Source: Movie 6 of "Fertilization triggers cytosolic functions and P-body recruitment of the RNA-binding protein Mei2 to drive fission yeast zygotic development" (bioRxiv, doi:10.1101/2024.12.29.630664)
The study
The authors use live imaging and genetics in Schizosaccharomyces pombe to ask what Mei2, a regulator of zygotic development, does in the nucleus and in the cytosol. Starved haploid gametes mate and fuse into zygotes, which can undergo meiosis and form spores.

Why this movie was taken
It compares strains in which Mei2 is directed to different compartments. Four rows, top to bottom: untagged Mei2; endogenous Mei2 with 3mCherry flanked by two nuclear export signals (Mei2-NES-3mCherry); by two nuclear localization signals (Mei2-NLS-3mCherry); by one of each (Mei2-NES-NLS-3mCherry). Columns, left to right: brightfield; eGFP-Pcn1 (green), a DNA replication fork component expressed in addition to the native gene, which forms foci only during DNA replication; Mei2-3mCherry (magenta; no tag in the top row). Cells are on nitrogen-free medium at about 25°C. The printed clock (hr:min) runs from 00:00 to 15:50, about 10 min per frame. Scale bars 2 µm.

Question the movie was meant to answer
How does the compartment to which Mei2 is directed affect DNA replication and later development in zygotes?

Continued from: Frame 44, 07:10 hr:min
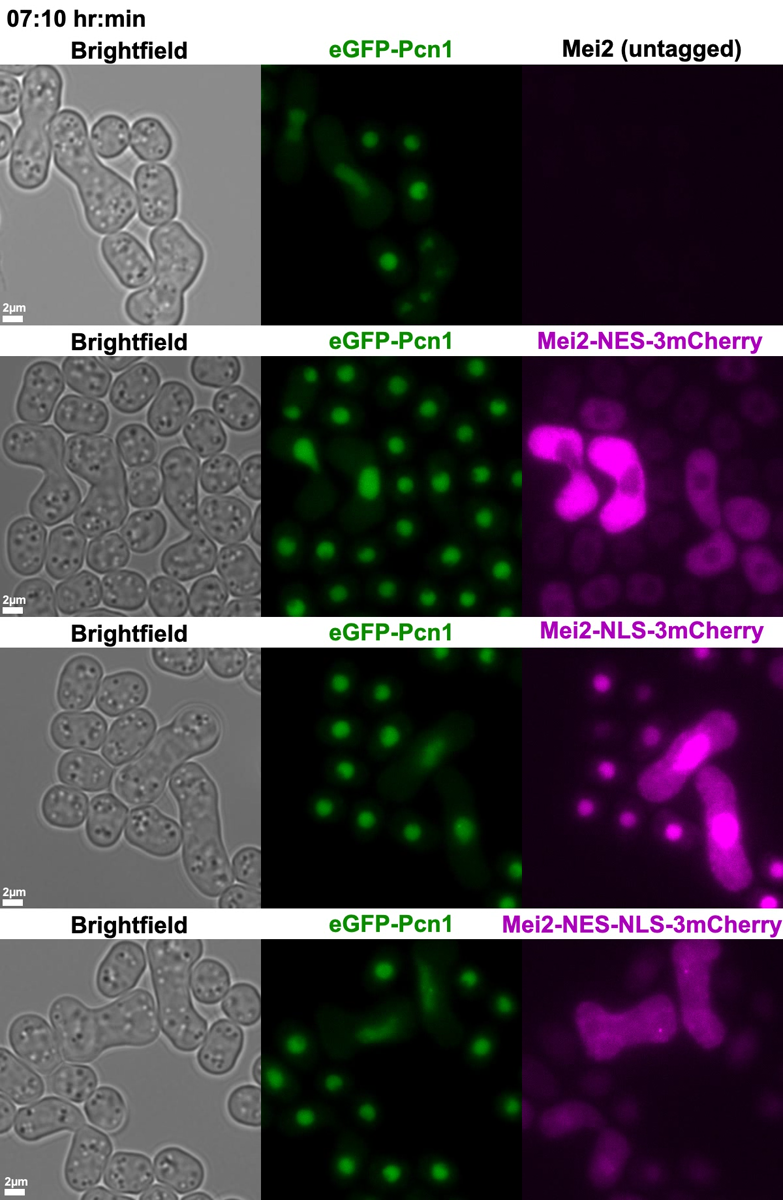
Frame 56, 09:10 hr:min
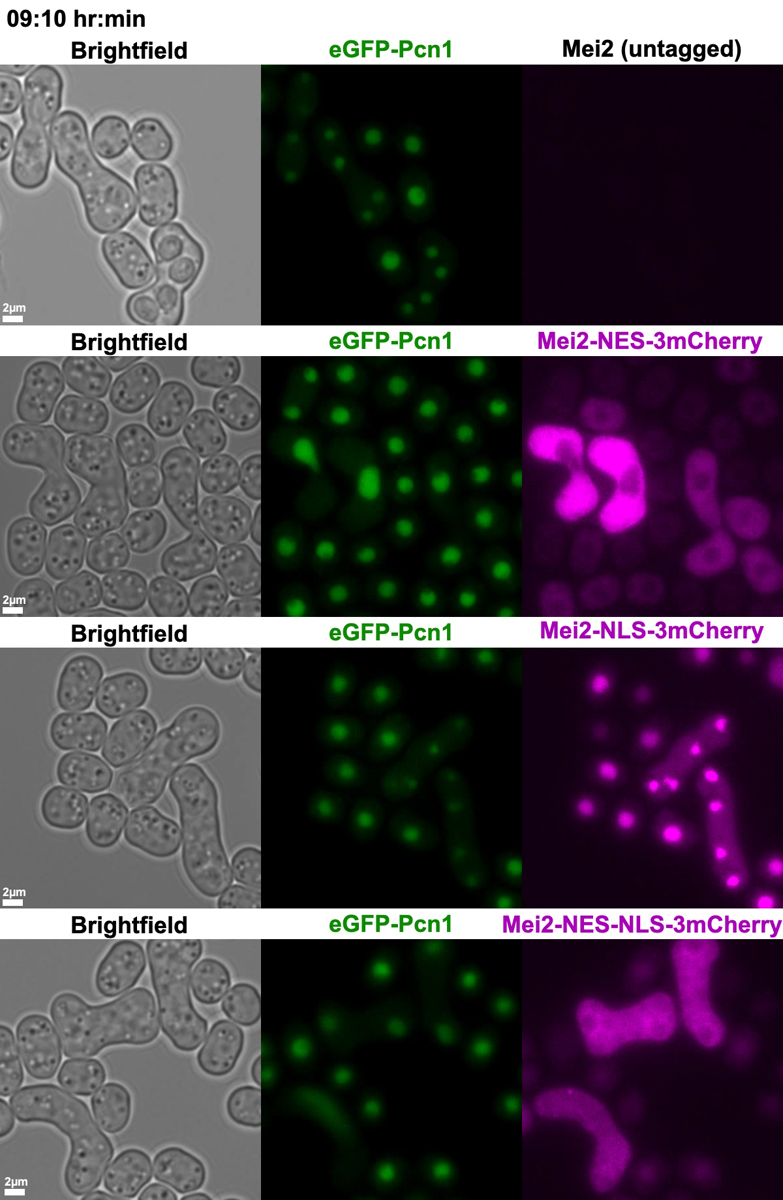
Nuclear access by Mei2 now goes with meiotic progress. Both Mei2-NLS zygotes divide: their nuclei separate around 07:30–07:50, still joined by a thin Mei2-filled bridge, as in a closed meiosis I. Pcn1 then disperses by 08:30 and returns in four small nuclei by 08:50. This fits the transient loss of the nuclear barrier known at anaphase II (PMC4735346). Cytosolic Mei2-NLS drops sharply at the same time while neighbouring cells hold steady, suggesting Mei2 is degraded at meiotic exit, though re-import may contribute.

In the untagged strain, the first zygote forms round spores. A second completes meiosis I by 07:20, disperses Pcn1 at about 08:00 and reaches four nuclei by 08:20. The third divides its nucleus at about 08:00–08:10 and enters its second division.

Both earlier Mei2-NES-NLS zygotes gather their nuclei and separate them at 08:40–08:50, completing meiosis I by 09:10. Mei2 is then lower inside the daughter nuclei, with a brighter rim around some of them. A third pair fuses, shows foci at about 07:50–08:40 and elongates its nucleus, with a probable Mei2 dot near one end.

The Mei2-NES zygotes give no new evidence here, because only their 06:30 image is shown.

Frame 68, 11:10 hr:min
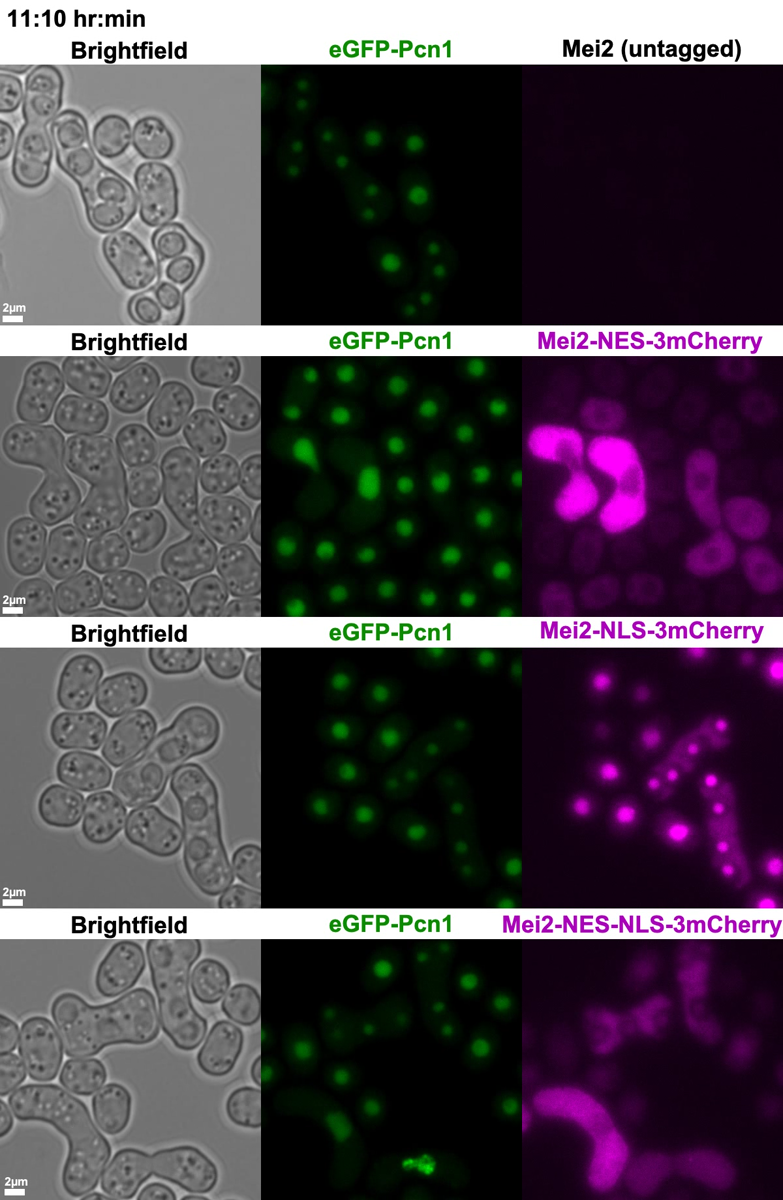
Nuclear access now carries Mei2-NLS and Mei2-NES-NLS zygotes toward sporulation. The two older Mei2-NES-NLS zygotes disperse Pcn1 at about 09:30 and 09:40, then regain small separate nuclei by 10:00, consistent with meiosis II. Their Mei2 roughly halves within about half an hour. The small nuclei take up some of it at 09:50–10:00, but too little to account for the loss, while the younger zygote keeps brightening. This strengthens the case for degradation at meiotic exit over re-import or bleaching.

Cytosolic Mei2 then becomes patchy, with dark rounded areas in these zygotes and around Mei2-NLS nuclei. Forespore membranes are probably enclosing each nucleus, as rounded outlines in the Mei2-NLS zygotes suggest. A second untagged zygote now holds obvious spores, and the third has gained four small nuclei.

The third Mei2-NES-NLS zygote keeps an elongated nucleus and Mei2 dot until about 10:10, then gathers it into a compact body, probably ending horsetail movement. A fourth pair fuses and brings its smooth nuclei together from 10:30. Foci appear at 11:00 while the two nuclei are still distinct, and they unite by 11:10 with foci still bright.

The Mei2-NES images remain the repeated one from 06:30, so they say nothing about this interval.

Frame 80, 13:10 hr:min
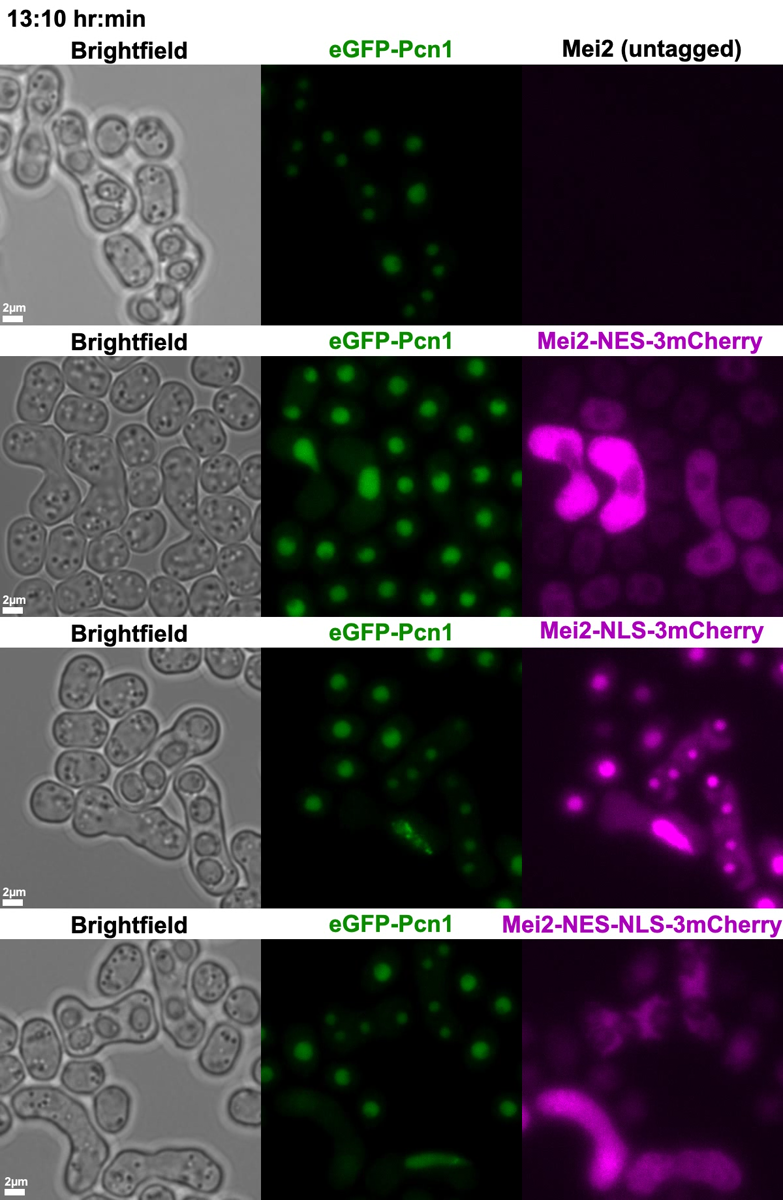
Fusion again releases S phase in cells that already held abundant nuclear Mei2. A third Mei2-NLS pair joins: its nuclei taper toward each other by 11:50, draw close by 12:10, touch at 12:20 and merge by 12:30 with Pcn1 still smooth. Foci fill the nucleus by 12:40 and persist at 13:10. Mei2-NLS rises, with a faint cytosolic share, as in the earlier pairs.

The third Mei2-NES-NLS zygote completes meiosis I: its single compact nucleus at 11:30 becomes two well-separated nuclei at 11:40, both darker than the Mei2-rich cytosol. They keep their Pcn1 until 12:20. At 12:30 Pcn1 spreads through the cell while Mei2 stays high, probably anaphase II before Mei2 degradation. The fourth zygote lengthens and displaces its nucleus while foci remain, to about 12:10. By 12:30 Pcn1 is smooth in a long nucleus, probably in horsetail movement. That is the last live image of this strain.

Older Mei2-NLS and Mei2-NES-NLS zygotes now hold distinct rounded spores, supporting the forespore-membrane reading. The untagged images repeat from 11:20 and the Mei2-NES images still show 06:30, so neither strain adds evidence after those times.

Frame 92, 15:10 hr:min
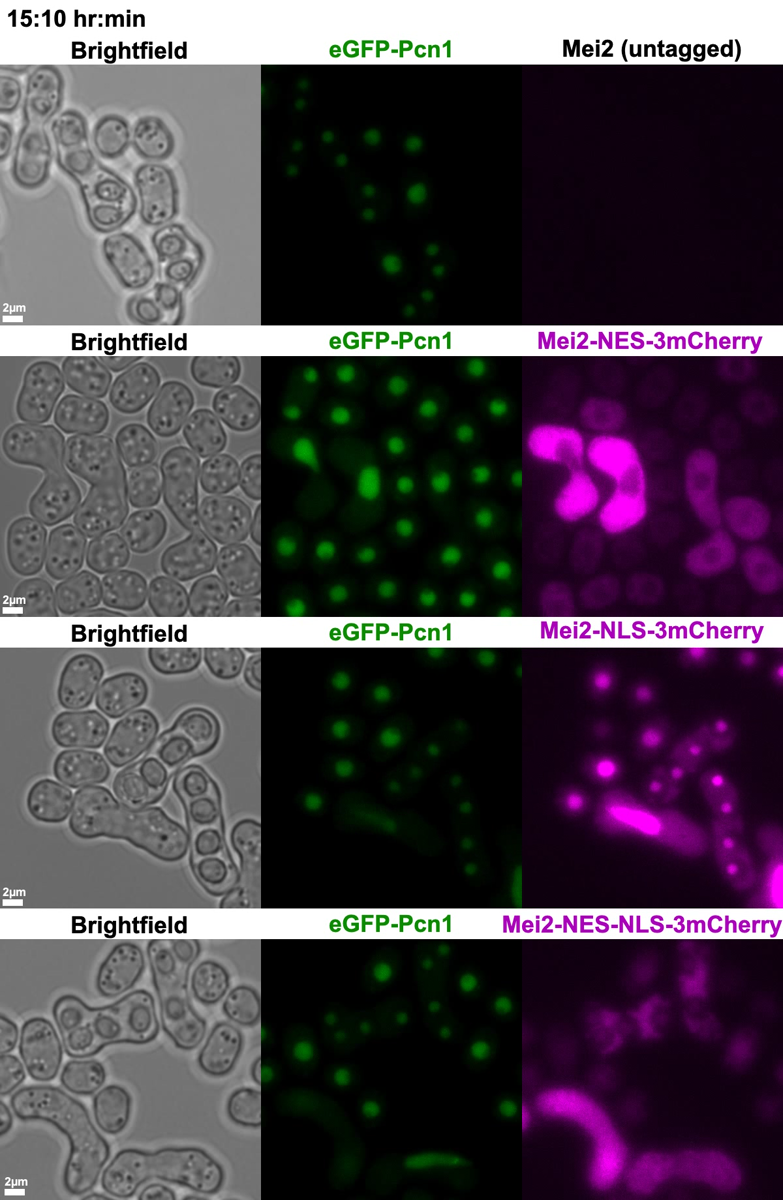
The third Mei2-NLS zygote completes premeiotic S phase and starts moving its nucleus, repeating the sequence of the first two pairs. Its scattered Pcn1 foci shrink to one dominant bright spot by 13:50, probably a late-replicating region such as rDNA or heterochromatin, and Pcn1 is smooth by 14:10. Replication thus lasts a little over an hour, much as in the first two Mei2-NLS zygotes. The broad nucleus then lengthens by 14:20 and shifts toward opposite ends of the zygote at 14:50 and 15:10, as expected of horsetail movement. Its cytosolic Mei2-NLS rises again.

A Mei2-rich cell at the field edge, probably another zygote, forms Pcn1 foci from 13:30 and loses them by 15:10. The older Mei2-NLS zygotes' spores gain firmer outlines, fitting wall maturation, and keep small Mei2-positive nuclei, so Mei2 clearance is incomplete.

Only the Mei2-NLS strain is still being followed. The other three strains show repeated final images throughout this interval, including the normally mobile elongated nucleus of the youngest Mei2-NES-NLS zygote, so their later fate is unseen.

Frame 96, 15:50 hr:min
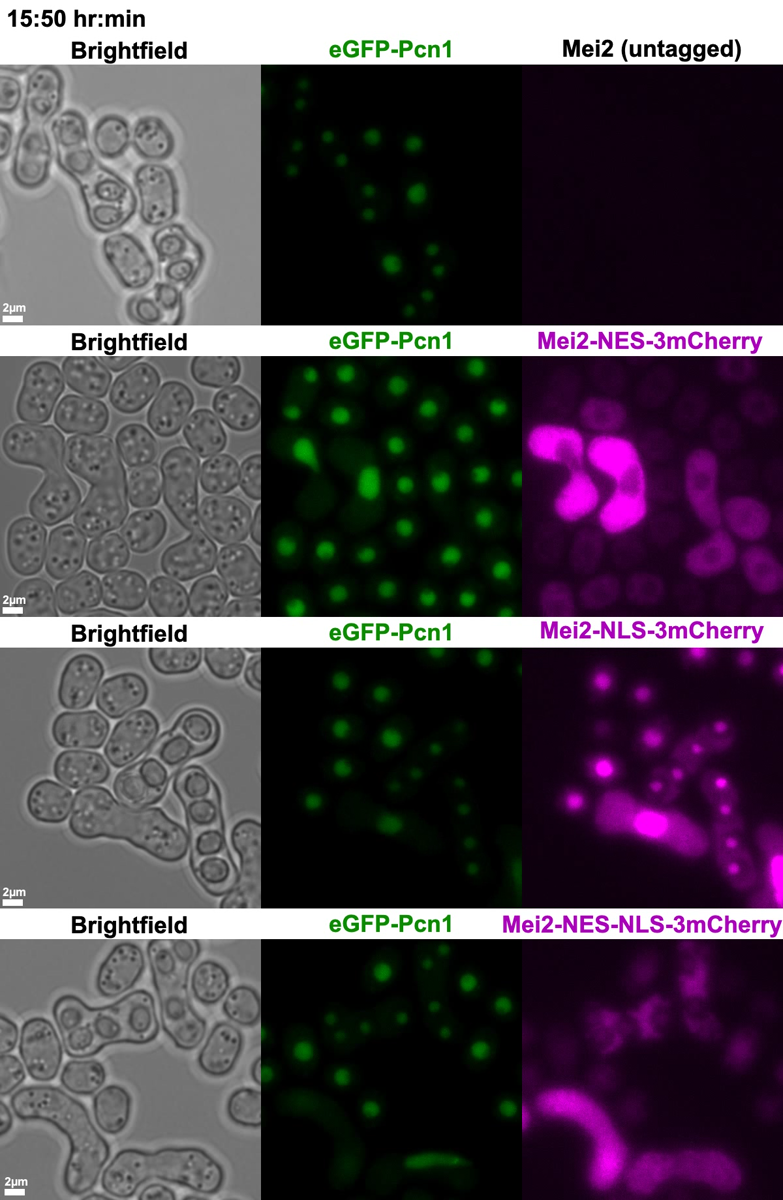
The third Mei2-NLS zygote probably ends horsetail movement here, although a pause remains possible. Its long nucleus shortens by 15:20, is still irregular and drawn out at 15:30, then forms a compact body near the middle of the zygote that keeps its shape and place from 15:40 to 15:50. The first two pairs also gathered their nuclei before meiosis I, but this one rounds up sooner after S phase and has not divided when the movie ends. Mei2 stays high in its nucleus and cytosol, as expected before degradation at meiotic exit. The older Mei2-NLS spores keep their small nuclei unchanged.

The other rows remain held images. Taken together, premeiotic S phase goes ahead with Mei2 directed to either side, whereas nuclear movement, meiosis and sporulation are seen only where Mei2 can reach the nucleus. The Mei2-NES zygotes were followed live only to 06:30, about two and a half and three hours after replication. By then they lacked the nuclear movement that the other strains began in late S phase, but the other zygotes took some two to three hours to divide, so a delayed division is not excluded here. The cause, perhaps unrestrained Mmi1, is not shown.

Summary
Nitrogen starvation leaves small, non-replicating gametes, some of which still finish mitosis; Mei2 is present but inactive, probably held by Pat1. At 00:00 even nuclei rich in Mei2-NLS lack replication foci. Fusion releases the programme: Mei2 rises in tagged zygotes, and Pcn1 foci mark premeiotic S phase from about 02:10 in Mei2-NES, 02:40 in untagged, 03:10 in Mei2-NLS and 05:00 in Mei2-NES-NLS zygotes. Foci last about an hour in most zygotes.

Untagged, Mei2-NLS and Mei2-NES-NLS nuclei then lengthen and move, probably in horsetail movement. Meiosis I follows some two to three hours after replication, first at 05:50, 07:30 and 08:40 respectively, and four small nuclei appear by 07:00, 08:50 and 10:00. Spores follow in all three strains. Mei2-NES zygotes complete nuclear fusion and replication by about 04:00, then keep one compact nucleus, nearly in place, and rising Mei2 until their live imaging ends at 06:30. Untagged images end at 11:20 and Mei2-NES-NLS images at 12:30; later pictures of these rows are repeats. Late-mating Mei2-NLS and Mei2-NES-NLS zygotes are unfinished.

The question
Zygotes replicate with Mei2 directed to the cytosol or the nucleus, but later development is seen only where Mei2 has nuclear access. At 03:20 foci fill Mei2-NES and Mei2-NLS zygote nuclei; at 05:40 they mark Mei2-NES-NLS. Afterwards only the Mei2-NES nuclei fail to move, and the other three strains divide and sporulate. The NES-NLS strain argues against the export signal or tag alone causing the failure.

The movie alone does not prove a permanent block, because Mei2-NES zygotes are followed only about as long after S phase as the others need to reach meiosis I. A companion movie of the study supports one: Mei2-NES zygotes keep high Mei2 and show no spores to 16:50, while Mei2-NLS zygotes sporulate. For replication, sufficiency is open. Residual nuclear Mei2-NES and visible cytosolic Mei2-NLS prevent strict separation, no Mei2-null control is shown, and in other work Mei3 drives many zygotes into S phase without Mei2 (PMC7815208).

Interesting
1. Replication began before the parental nuclei had fully merged in both Mei2-NES zygotes, in Mei2-NES-NLS zygotes and in one untagged pair, but all three clear Mei2-NLS pairs merged before foci were seen. Strong nuclear import of Mei2 may slightly delay S phase, or nuclei may merge faster. Confidence is low, given few pairs and ten-minute steps; timing fusion, nuclear merging and first foci in many zygotes, including *mei2*Δ, would test it.

2. Mei2-NLS and Mei2-NES-NLS drop around the second division, whereas Mei2-NES was still rising at 06:30. Meiotic exit probably triggers degradation, although some Mei2 persists in spore nuclei. In other work a proteasome subunit moves from nucleus to cytosol when the nuclear barrier opens at anaphase II (PMC7712896), which could contribute. Confidence is moderate; proteasome or APC/C inhibition and arrest before anaphase II would test this.

3. Mei2-NES-NLS forms a tiny dot that travels with the nucleus after S phase, whereas none is visible in Mei2-NES, as the study's own meiRNA movie also reports. Zygotes lacking meiRNA likewise replicate but do not undergo meiosis (PMC6170507), so losing the dot could leave Mmi1 active. Loss of the later factor Mei4 prolongs nuclear movement rather than abolishing it (PMC4359684), so the still Mei2-NES nuclei suggest an earlier defect. I am fairly confident of the dot but not of its role. Labelling *sme2* and Mmi1, then removing Mmi1 in Mei2-NES zygotes, would show whether progress is restored.

